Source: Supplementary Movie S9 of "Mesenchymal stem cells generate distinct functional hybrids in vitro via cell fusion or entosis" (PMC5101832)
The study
The authors co-culture mouse mesenchymal stem cells (MSCs) with mouse embryonic stem cells (ESCs), sort double-coloured cells by flow cytometry, and film them to learn how the two cell types interact and what becomes of the resulting cells.

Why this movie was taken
It follows a cell from the eGFP+/mRFP+/E-cadherin+ sorted population, the gate used to select fused cells with two nuclei in one cytoplasm (heterokaryons). MSCs carried the histone label H2B-eGFP (green) and ESCs carried H2B-mRFP (red), so colour marks chromatin and its labelled histones by parental origin. No drug treatment is stated. Panels, left to right, as judged from the frames: transmitted light (DIC) with both colours overlaid, green and red merged, green alone, red alone. Live imaging at 37 °C and 5% CO2; images stated every 5 min; printed clock runs from 00:00 to 04:20 (hh:mm). The file has more frames than this interval implies, so frames may be repeated. Scale not stated.

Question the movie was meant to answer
What happens to a sorted fused cell and its two labelled nuclei over the hours after sorting?

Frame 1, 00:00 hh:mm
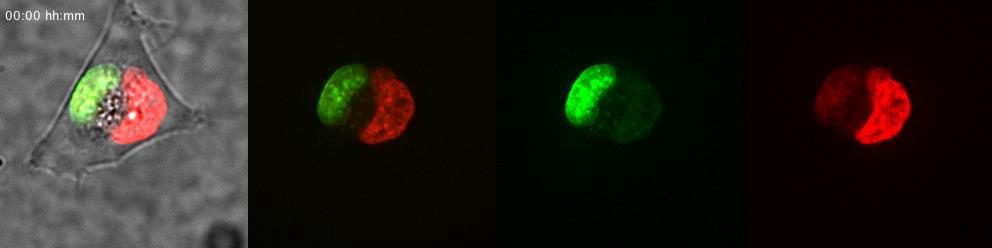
A single adherent cell holds two interphase nuclei in what looks like one cytoplasm, as expected for a heterokaryon made when an MSC fuses with an ESC. The MSC-derived nucleus carries H2B-eGFP and the ESC-derived nucleus H2B-mRFP. Both have smooth borders and decondensed, mottled chromatin, so neither has entered mitosis. The cell is spread into a pointed, MSC-like shape, and no membrane is visible between the nuclei. They curve around a granule-rich zone, probably a shared perinuclear centre of vesicles and lysosomes, perhaps with the centrosomes and Golgi, though none of these is labelled.

Each nucleus also carries a weak signal of the other parent's histone: H2B-mRFP in the MSC-derived nucleus is about 30% as bright as in its partner, and H2B-eGFP in the ESC-derived nucleus about 14%. H2B is made in the cytoplasm and imported, so in a fused cell new copies can enter either nucleus, while chromatin-bound H2B exchanges slowly and keeps each parental label dominant. The reciprocal signal argues against two cells merely stuck together, and against an ESC engulfed whole: in a companion movie of an ESC inside an MSC, each nucleus shows only a few per cent of the other label. Channel bleed-through is therefore unlikely to explain it, although the settings may differ.

The experiment asks whether the nuclei stay separate, mix their histones further, or enter mitosis. In other heterokaryons, joint envelope breakdown can place both chromosome sets on one spindle and yield hybrid daughters with single, mixed nuclei.

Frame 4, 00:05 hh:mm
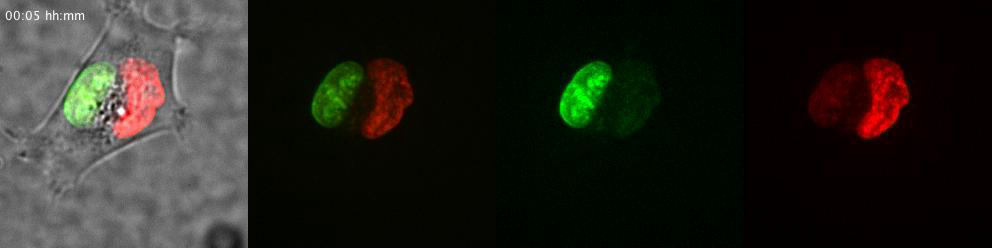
The heterokaryon stays in interphase and behaves as one motile cell, rebuilding its adhesive edge around two separate nuclei. It draws out a new process on the MSC-nucleus side, while the edge beside the ESC-derived nucleus bows inward between anchored corners, as expected when actomyosin tension pulls membrane taut between adhesions. Both nuclei and the granules between them stay together, which supports a shared cytoskeleton.

The ESC-derived nucleus deforms more than its partner. Its outer flank goes from rounded to angular and then notched, while the MSC-derived nucleus remains a smooth oval. In other work, ESC nuclei have little lamin A/C and are soft, so cytoskeletal forces are probably denting this one. Its chromatin remains mottled, without condensed chromosomes, so this is not mitotic entry. The weaker H2B-mRFP here is more likely focus than histone loss.

Successive images under the same clock reading differ, so they are not repeats, and rates read from this clock are uncertain.

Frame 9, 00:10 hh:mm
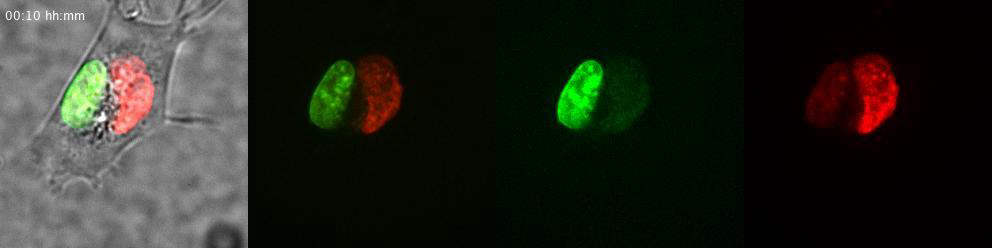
The heterokaryon is still in interphase and is redistributing its protrusions. It withdraws the process beside the MSC-derived nucleus and extends a thin, straight one from the corner on the ESC-nucleus side, past where that corner stood before. This is probably actin-driven probing, with local adhesion deciding which extensions last.

The notch in the ESC-derived nucleus smooths into a rounded outer flank early in the interval, so the dent was reversible, as expected if a local load eased on a soft nucleus. Its inner face stays concave around the granules, where the shared organelle zone probably keeps pressing. The MSC-derived nucleus also narrows and lengthens as the granule zone between the nuclei thins, so it is not as unchanging as I described; whole-cell tension or slight rotation could explain this.

Both nuclei keep decondensed chromatin, and an H2B-poor hollow, probably a nucleolus, stays visible in the ESC-derived one for much of the interval. The weak reciprocal histone signals show no clear rise, so there is no evidence of further mixing.

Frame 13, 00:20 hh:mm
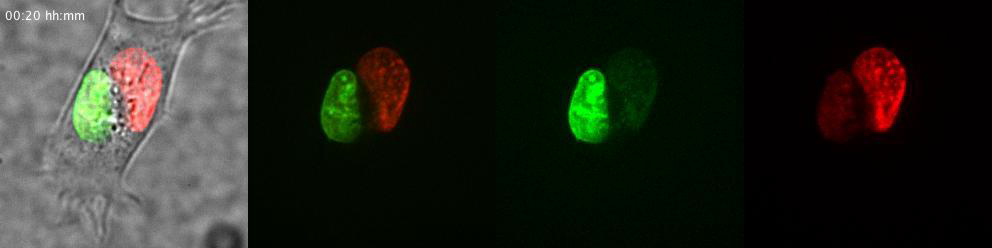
The heterokaryon is now sliding its two nuclei past each other while both stay in interphase. The MSC-derived nucleus shifts toward the end of the cell bearing several fine processes, while the ESC-derived nucleus moves the opposite way, so a side-by-side pair becomes staggered. The whole cell narrows at the same time, and its lone side process retracts, briefly re-extends and is then largely lost. A narrower cell leaves less room for nuclei abreast, so lateral squeezing probably drives the stagger, although dynein or kinesin pulling on each nucleus separately could do the same.

Both nuclei taper, in opposite directions, with the granules lined up in the gap between them. A bright chromatin spot inside an H2B-poor ring, possibly heterochromatin at a nucleolus, keeps its place at the tip of the MSC-derived nucleus as that nucleus turns upright, so its chromatin travels largely as a unit.

The nuclei can therefore move semi-independently in shared cytoplasm, and closer packing has brought no clear rise in either reciprocal histone signal.

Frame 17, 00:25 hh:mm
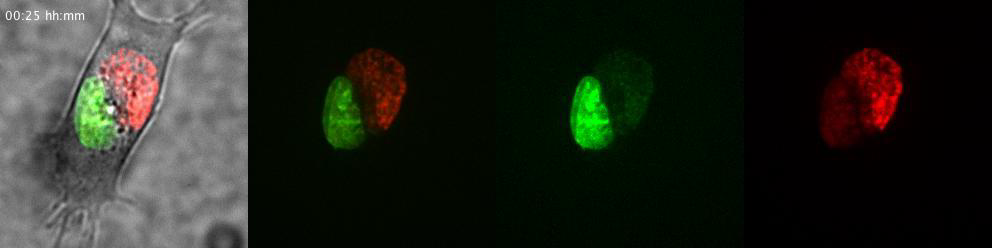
The heterokaryon stays in interphase and deepens the stagger between its nuclei, mostly early in the interval. The MSC-derived nucleus slips further toward the end bearing fine processes while the two stay pressed together at about the same centre-to-centre distance, so they slide along each other rather than close up. The ESC-derived nucleus broadens at its wide end, lapping toward the tip of the MSC-derived nucleus, which stays a tapered oval. The row of granules between them shortens to a smaller group around one highly refractile body, probably a large vesicle or lipid droplet. Faint H2B-mRFP lies over some granules, suggesting that the soft ESC-derived nucleus spreads above or below them. This is apposition or overlap, not nuclear fusion: each nucleus keeps its own outline and dominant histone, and neither reciprocal signal clearly rises.

The side process I called largely lost regrows early, then retracts again, while the fine processes at the same end of the cell extend and persist. Adhesion probably holds better at that end, keeping the cell elongated and its nuclei confined. The late shadow there is probably out-of-focus material, not a cytoplasmic change.

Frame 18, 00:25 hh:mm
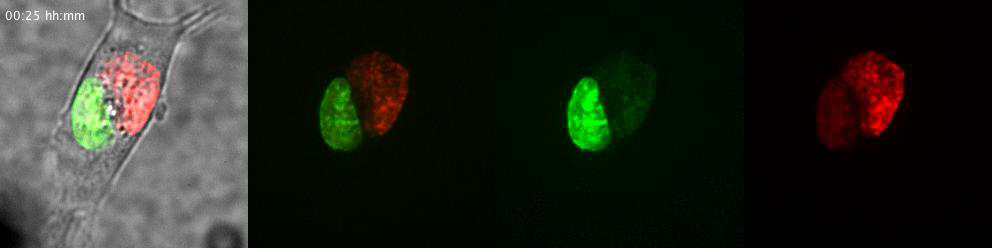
The heterokaryon stays in interphase, and its nuclei hold their staggered arrangement rather than closing further. They even shift very slightly apart, with a column of granules still between them, so the earlier narrowing looks like reversible jostling and not a step toward nuclear fusion. The ESC-derived nucleus again changes shape more: its rounded outer flank becomes angular beside the taut cell edge, while the MSC-derived nucleus stays a smooth tapered oval. This fits a softer nucleus yielding to local cytoskeletal load, though slight rotation could contribute.

The single refractile body now appears as two adjacent bright spots, probably neighbouring vesicles or droplets moving or coming into focus. A small bump also appears on the cell edge beside the ESC-derived nucleus, perhaps a bleb or short protrusion.

The shadow has moved off the cell, supporting passing out-of-focus material. The fine processes are blurred, so their retraction cannot be judged. Chromatin remains decondensed, and neither reciprocal histone signal clearly rises.

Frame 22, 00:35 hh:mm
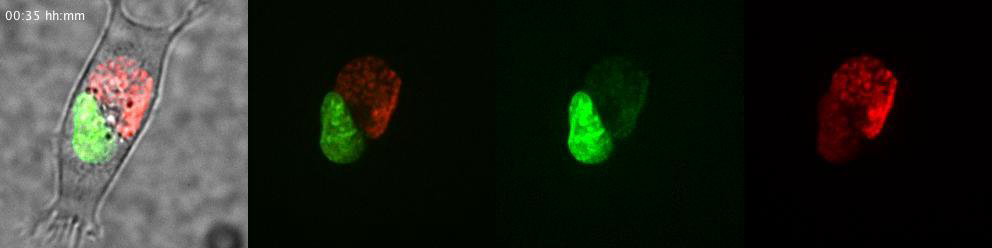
The heterokaryon stays in interphase and resumes staggering its nuclei. The MSC-derived nucleus creeps steadily toward the end bearing fine processes, while the ESC-derived nucleus shifts much less. This looks more like a pull or squeeze on one nucleus than drift of the whole cell; actomyosin confinement or microtubule motors remain possible.

The MSC-derived nucleus is now the one that deforms most clearly. Its tip narrows and, late in the interval, its outer flank develops a shallow waist beside the cell edge. It therefore also yields to local load, so nuclear softness alone does not explain which nucleus bends. Its bright chromatin band keeps its place, suggesting bending rather than reorganised chromatin. The ESC-derived nucleus tapers along the opposite edge, curving around the granules.

A side process appears briefly near the fine processes and retracts, while those fine processes remain, showing that my earlier uncertainty was not hiding their loss. The bump beside the ESC-derived nucleus has gone. Neither reciprocal histone signal clearly rises.

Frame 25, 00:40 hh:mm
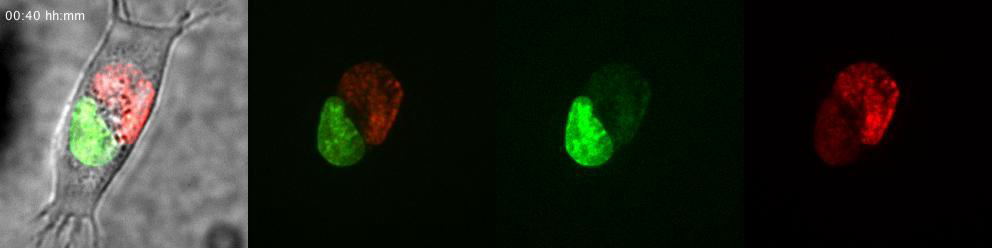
The heterokaryon stays in interphase and relaxes the local load that was bending its MSC-derived nucleus. That nucleus loses its waist within the interval: it shortens and broadens, and its outer flank rounds out while its inner face straightens along the granule zone. The waist was therefore a reversible dent, much like the earlier notch in the ESC-derived nucleus. A small spur reappears on the neighbouring cell edge while the nucleus fills out, so local remodelling of the actin cortex may have eased the squeeze, though slight nuclear rotation could contribute.

Staggering has paused. Both nuclei now shift modestly toward the end bearing fine processes, with the ESC-derived nucleus moving at least as far as its partner, which fits shared movement more than the selective pull I suggested before. Granules still line their boundary and rearrange, some gathering near the ESC nucleus's tapered end, perhaps by microtubule transport.

Out-of-focus material hides the spur's fate. Chromatin remains decondensed, and neither reciprocal histone signal clearly rises.

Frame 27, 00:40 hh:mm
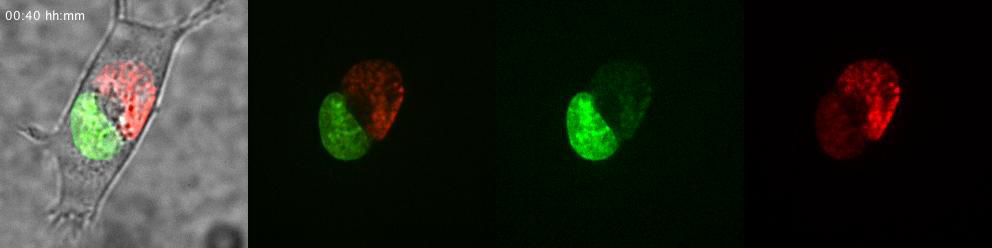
The heterokaryon, still in interphase, moves its protrusive activity from its end to its flank. A small stub on the edge beside the MSC-derived nucleus grows into a side process with a splayed tip, while the fine processes at the nearby end shorten. Actin assembly probably drives the new extension; its base now forms a corner with a straight, taut edge running from it, which suggests it bears tension, perhaps through a new adhesion. It may arise from the earlier spur, whose fate was hidden.

The MSC-derived nucleus keeps filling out, its narrow tip becoming blunter, which fits further relief of lateral squeezing as the cell widens here. The granule zone opens between the nuclei, and the ESC-derived nucleus curves more deeply around it, so their close contact is again reversible. Both nuclei edge slightly back from the fine-process end, so the earlier shared shift was not sustained.

Chromatin remains decondensed, and neither reciprocal histone signal clearly rises.

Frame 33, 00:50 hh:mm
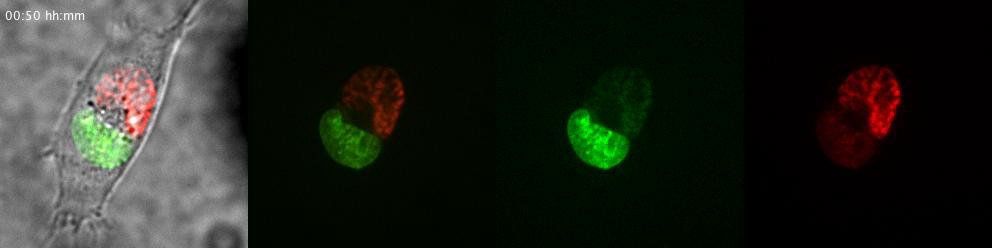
The heterokaryon stays in interphase while its MSC-derived nucleus turns and bends around the shared granule zone. That nucleus swings from lying along the cell to lying more across it, slowly at first and faster late on, tucking beneath the ESC-derived nucleus's tapered end. Its straight inner face becomes concave, so it is now bean-shaped. The ESC-derived nucleus moves little and keeps its curve, and together they cup a rounder pocket of granules. Organelles or microtubules centred there probably press on both nuclei, although nuclear rotation could expose a different profile.

The new side process shrinks to a stub early in the interval, so any adhesion at its tip did not hold, contrary to what I suggested. The thinner of the two processes at the ESC-nucleus end fades from view, by retracting or by lifting out of focus, leaving one long process clearly visible there. The fine processes at the opposite end lengthen, then shorten again.

Both nuclei keep decondensed chromatin, and neither reciprocal histone signal clearly rises.

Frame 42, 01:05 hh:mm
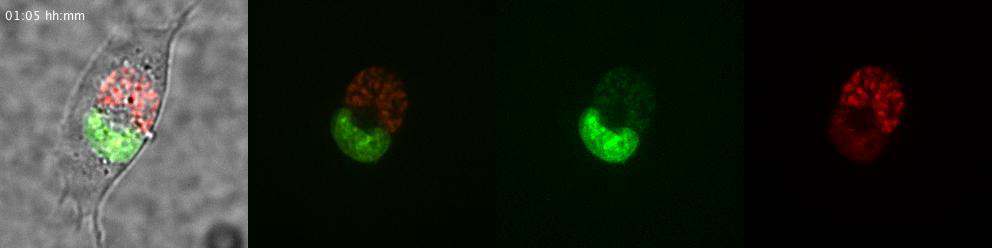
The heterokaryon, still in interphase, draws its nuclei into a tighter nested pair. The MSC-derived nucleus slides along the gap toward the taut cell edge and deepens its concavity into a crescent, while the ESC-derived nucleus moves less and its tapered end blunts, making it rounder. Together they now almost enclose the granule pocket, supporting a shared centre, probably organelles with microtubules, that indents both nuclei.

A refractile body, probably a vesicle or droplet, passes from beside the ESC nucleus's tapered end to the cell edge, where it finally makes a small bulge. Being squeezed out by the approaching nuclei or carried by a motor would both fit; release is not seen.

The stub beside the MSC nucleus briefly lengthens, then retracts completely, and the fine processes give way to one long tail, leaving the cell spindle-shaped. The thinner process at the ESC-nucleus end shows again at 01:05, so it had defocused or has regrown.

The ESC-derived nucleus is losing its own label. Its H2B-mRFP becomes patchier and falls by about a fifth, while the H2B-eGFP in the same nucleus falls by less than a tenth, so focus alone cannot explain the loss. Since 00:00 its H2B-mRFP has fallen by over 40% relative to that H2B-eGFP. H2B-mRFP in the MSC-derived nucleus has changed far less, so the two nuclei are becoming more alike in H2B-mRFP even though neither reciprocal signal rises in absolute brightness. Turnover of H2B-mRFP from ESC chromatin with import into both nuclei would fit; bleaching may contribute. No discrete chromosomes appear.

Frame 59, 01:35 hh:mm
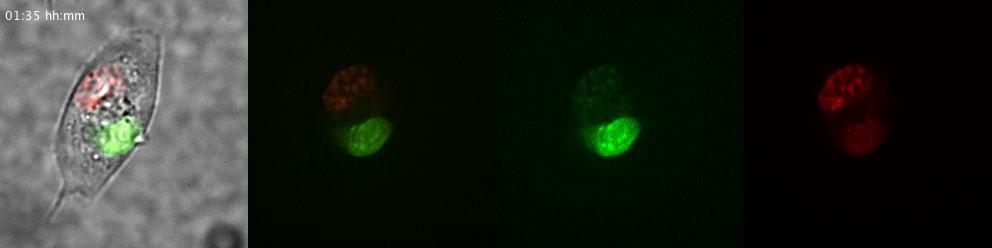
The heterokaryon, still in interphase, unpacks its nested nuclei and separates them across a broad band of granules. The ESC-derived nucleus withdraws from the taut edge toward the opposite one, mostly in the first half of the interval, while the MSC-derived nucleus stays by the taut edge. Its crescent flattens, then rounds to a compact oval, so the deep indentation was another reversible one. The granules spread from an enclosed pocket, which probably relieves their pressure on both nuclei.

The cell also pulls in both processes at the ESC-nucleus end and its concave edge bulges outward, leaving a fuller, leaf-shaped body; the opposite tail shortens and later re-forms. Lost adhesion and a thickening cell would fit. One side of each nucleus dims gradually, so their apparent shrinkage probably includes tilting out of focus.

The refractile body remains stuck at the edge without visible release. H2B-mRFP in the ESC-derived nucleus stays clumpy but forms no chromosomes. It falls by roughly another sixth while the H2B-eGFP in that nucleus holds steady, so the loss of its own label continues beyond what tilt explains. H2B-mRFP in the MSC-derived nucleus also holds, so neither reciprocal signal rises in brightness, but the difference between the nuclei keeps narrowing.

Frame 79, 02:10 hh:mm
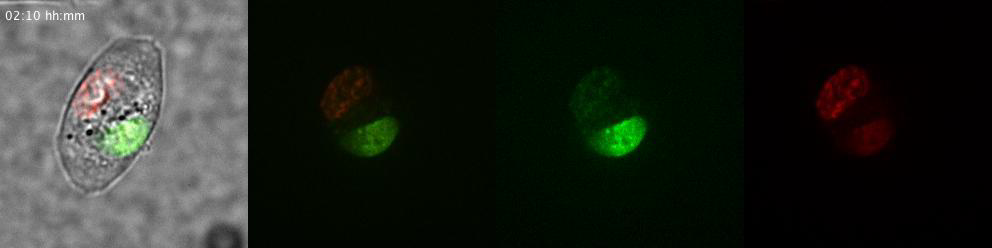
The heterokaryon, still in interphase, lets go of its last tail and rounds into a smooth oval. The tail goes within the first few minutes, leaving a blunt, ragged end that smooths over by about 01:55; the opposite end also loses its sharper corners. Adhesion loss with cortical tension evening out the edge would explain this. Cells also round before mitosis, but neither nucleus shows discrete chromosomes, so this is not evidence of mitotic entry.

The MSC-derived nucleus broadens across the cell into a half-moon, its flatter face toward the granules, probably as it regains room or tilts back into focus. The granules line up between the nuclei, and a few dark ones spread to the opposite flank, so the shared organelle zone now stretches across the cell as a band.

The refractile body at the edge fades to a small bump; release, shrinkage or loss of focus could each explain that. H2B-mRFP is visible in the MSC-derived nucleus, but neither reciprocal signal clearly rises.

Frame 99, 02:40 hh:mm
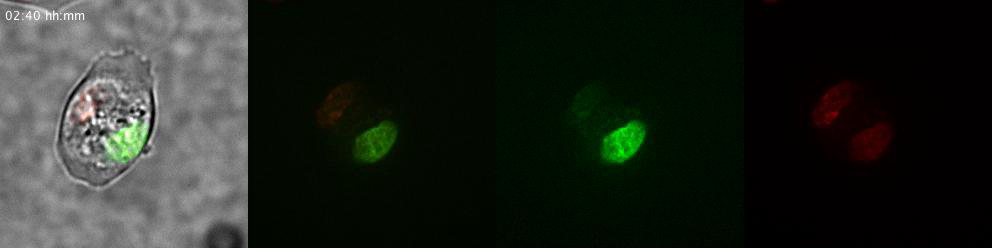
The heterokaryon, still in interphase, gathers its organelles and nuclei into a shorter, probably thicker body and regains protrusive activity at the ESC-nucleus end. From about 02:20 that end turns from smooth to ragged with tiny spikes around a granule-poor rim, as expected of an actin-rich ruffling edge, while the opposite end briefly becomes angular and then blunts. This argues against sustained rounding toward mitosis.

The MSC-derived nucleus loses its half-moon shape, becoming a compact oval turned along the cell edge, with granules still separating it from its partner. The ESC-derived nucleus seems to narrow and fade, but a faint curved outline extends beyond its bright H2B-mRFP, so it probably tilts or leaves focus rather than shrinks.

H2B-mRFP now looks nearly equal in the two nuclei. Within this interval the ESC-derived nucleus loses nearly as much H2B-eGFP as H2B-mRFP, so focus explains much of the latest dimming. Over the whole movie so far it does not: H2B-mRFP in that nucleus has fallen by about 60% relative to the H2B-eGFP beside it, while the MSC-derived nucleus has kept about three quarters of its own H2B-mRFP brightness. Equal bleaching would have dimmed H2B-mRFP in both, so the share held by the MSC-derived nucleus has probably grown, by slow histone exchange, even though its absolute signal has not.

The edge bump sharpens again, so its earlier fading was probably focus, not release.

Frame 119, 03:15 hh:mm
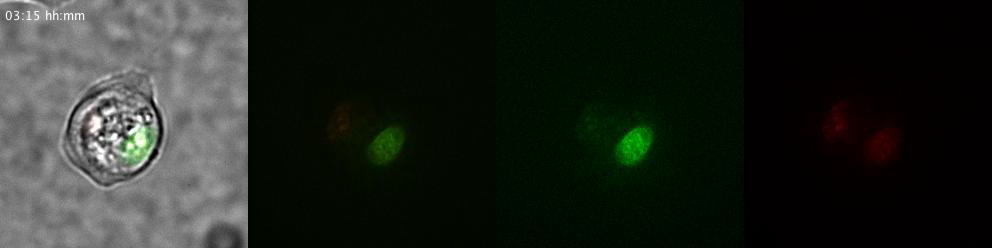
The heterokaryon, still in interphase, contracts into a rounder, thicker body, so I was too quick to say its ruffling argued against sustained rounding. The end spikes smooth away by about 02:55. Then, mainly after 03:05, the granule-rich centre draws in behind a strongly refractile border, leaving thin, granule-poor skirts at both ends. Cortical actomyosin is probably pulling in the cell body faster than the remaining adhesions release.

Early mitosis could drive this, but the MSC-derived nucleus keeps a smooth outline and mottled chromatin, and neither nucleus shows discrete chromosomes. Simple loss of spreading, or stress from imaging, fits as well.

The nuclei remain separate, with granules packed between them. H2B-mRFP in the ESC-derived nucleus brightens at 02:45, revealing a broader outline, then fades in both nuclei as the cell thickens. This supports tilt and focus change over histone loss, and neither reciprocal signal clearly rises. The edge bump flattens against the cortex as a dark spot, without visible release.

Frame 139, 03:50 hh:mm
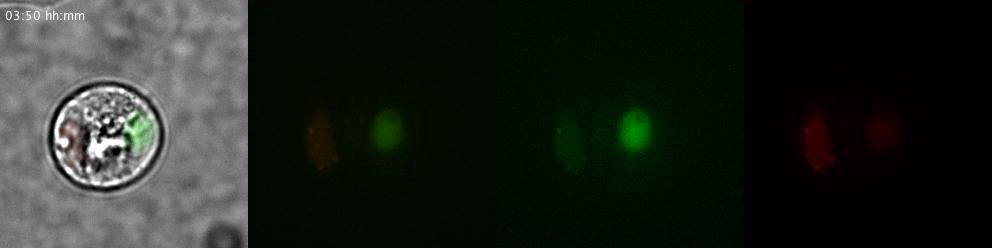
The heterokaryon collapses into a ball and then swells slightly, which looks more like cell injury than mitosis. By 03:20 it has lost its skirts and contracted into a highly refractile body with lobes, probably blebs, at its edge. The near-loss of both histone signals then is defocus, since they return by 03:25. From there it is a smooth sphere whose outline widens slowly, as expected if water enters through failing ion control or a damaged membrane.

The nuclei sit on opposite sides of the granules, still separate. At 03:25 chromatin in the ESC-derived nucleus is clumped along its rim, with H2B-eGFP at matching spots, so the weak label is probably in that chromatin unless it is bleed-through. By 03:50 the clumps have mostly faded into an even signal, and the MSC-derived nucleus also loses its mottling. Prophase could give peripheral clumps but should progress to chromosomes; none appear. This fits degenerating chromatin, though focus contributes and death is unproven without a viability marker.

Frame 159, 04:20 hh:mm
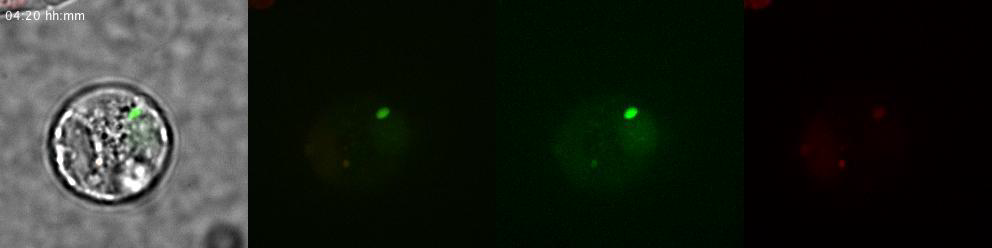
The heterokaryon now looks to be dying: it keeps swelling, and its MSC-derived nucleus abruptly loses its chromatin organisation. Until 04:10 that nucleus stays an even oval that swells with the cell, its profile growing by about a fifth. An H2B-poor spot, probably a nucleolus, shows in it briefly around 04:00, so its earlier loss of mottling was partly focus. By 04:15 H2B-eGFP concentrates in one small, bright body at the nuclear edge and a fainter fragment, leaving a dim remainder. By 04:20 that remainder has lost about two thirds of its 04:10 brightness, while weak H2B-eGFP rises about threefold through the cytoplasm.

Chromatin collapse (pyknosis) with histone leaking through a failing envelope fits best. A metaphase plate is unlikely, since no chromosomes condensed first. The ESC-derived nucleus fades into diffuse H2B-mRFP, although its outline stays visible in transmitted light. A small spot carrying both labels, with H2B-mRFP stronger, detaches from its edge early in the interval and persists beside it, probably a fragment of its chromatin.

The cell outline widens at a steady pace, with no jump when the MSC-derived chromatin collapses. Since 03:25 its diameter has grown by about a fifth, roughly 70% more volume if it stays a sphere. Failing volume control thus precedes nuclear collapse, as in necrosis-like death, but no viability dye confirms it.

The nuclei never visibly fuse or enter mitosis. Imaging stress could have contributed, and this is one cell.

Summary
The movie follows one adherent heterokaryon, in which an MSC-derived nucleus (H2B-eGFP) and an ESC-derived nucleus (H2B-mRFP) appear to share one cytoplasm and move with one cell body. From 00:00 to about 01:05 the cell extends and retracts processes while its nuclei stagger, press together and nest around a granule-rich zone, probably a shared organelle and microtubule centre. Both nuclei dent and recover, as expected under changing cytoskeletal load. By 01:35 they separate across a band of granules. Meanwhile the ESC-derived nucleus steadily loses H2B-mRFP, and the two nuclei become nearly equal in it by 02:40. The cell loses its last tail and becomes a smooth oval by 02:10, ruffles briefly at one end around 02:20–02:40, then contracts from about 03:05 into a refractile ball by 03:20. It swells steadily from 03:25, gaining about a fifth in diameter by 04:20. By 04:15 H2B-eGFP has collapsed into a small bright body, and by 04:20 weak label spreads through the cell, while the ESC-derived nucleus fades to diffuse H2B-mRFP. Failing volume control and chromatin collapse suggest death, probably necrosis-like.

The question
The movie answers the question partly. After sorting, this fused cell keeps two separate interphase nuclei for hours: 00:00, 00:25, 00:40 and 02:10 each show two outlines with different dominant histones. The nuclei rearrange but never visibly fuse, and neither forms discrete chromosomes or enters a recognisable mitosis. The cell then rounds, swells and apparently dies, as 03:20–04:20 show; the compact H2B-eGFP body at 04:20 is the clearest sign, and the authors' legend also describes cell death. Weak reciprocal histone signal is present from the start and never rises in brightness, but H2B-mRFP in the ESC-derived nucleus falls by about 70% relative to H2B-eGFP in that nucleus by 03:25, while the MSC-derived nucleus keeps most of its H2B-mRFP until the cell rounds. This suggests continuing exchange without proving it. Death lacks a viability marker, its cause is unknown, and one cell cannot give the usual fate. Three different images share each clock reading, so if the stated 5 min interval is right, the real time could be up to three times longer than the clock shows.

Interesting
First, both nuclei dent reversibly around the granule zone, most deeply at 01:05. A shared centrosome and microtubule array may shape and position them. I am moderately sure of the dents and unsure of the cause; labelling microtubules, centrosomes and lamin A/C, then depolymerising microtubules or inhibiting myosin, would test it.

Second, each nucleus carries the other parent's histone from 00:00, and the ESC-derived nucleus then loses its own label selectively. New H2B may be imported into both nuclei while H2B-mRFP turns over in ESC chromatin. In companion movies, an ESC engulfed by an MSC shows almost no reciprocal label, a cell with H2B-eGFP alone shows no H2B-mRFP signal, and another heterokaryon loses ESC-nucleus H2B-mRFP while unfused red neighbours stay bright. Bleed-through is therefore unlikely, and confidence in exchange is moderate; bleaching may add to the loss. Single-label controls at the same settings, filming from fusion onward and photobleaching one nucleus would separate these.

Third, the nuclei fail differently: H2B-eGFP condenses abruptly into a compact body, while H2B-mRFP becomes mostly diffuse, after peripheral clumps at 03:25 and loss of a small double-labelled fragment. Parental chromatin or envelopes may differ in stability. Confidence is low, given focus changes and one cell. Z-stacks of many cells with swapped labels, a membrane-permeability dye and a caspase reporter, plus unfused and low-light controls, would test this.

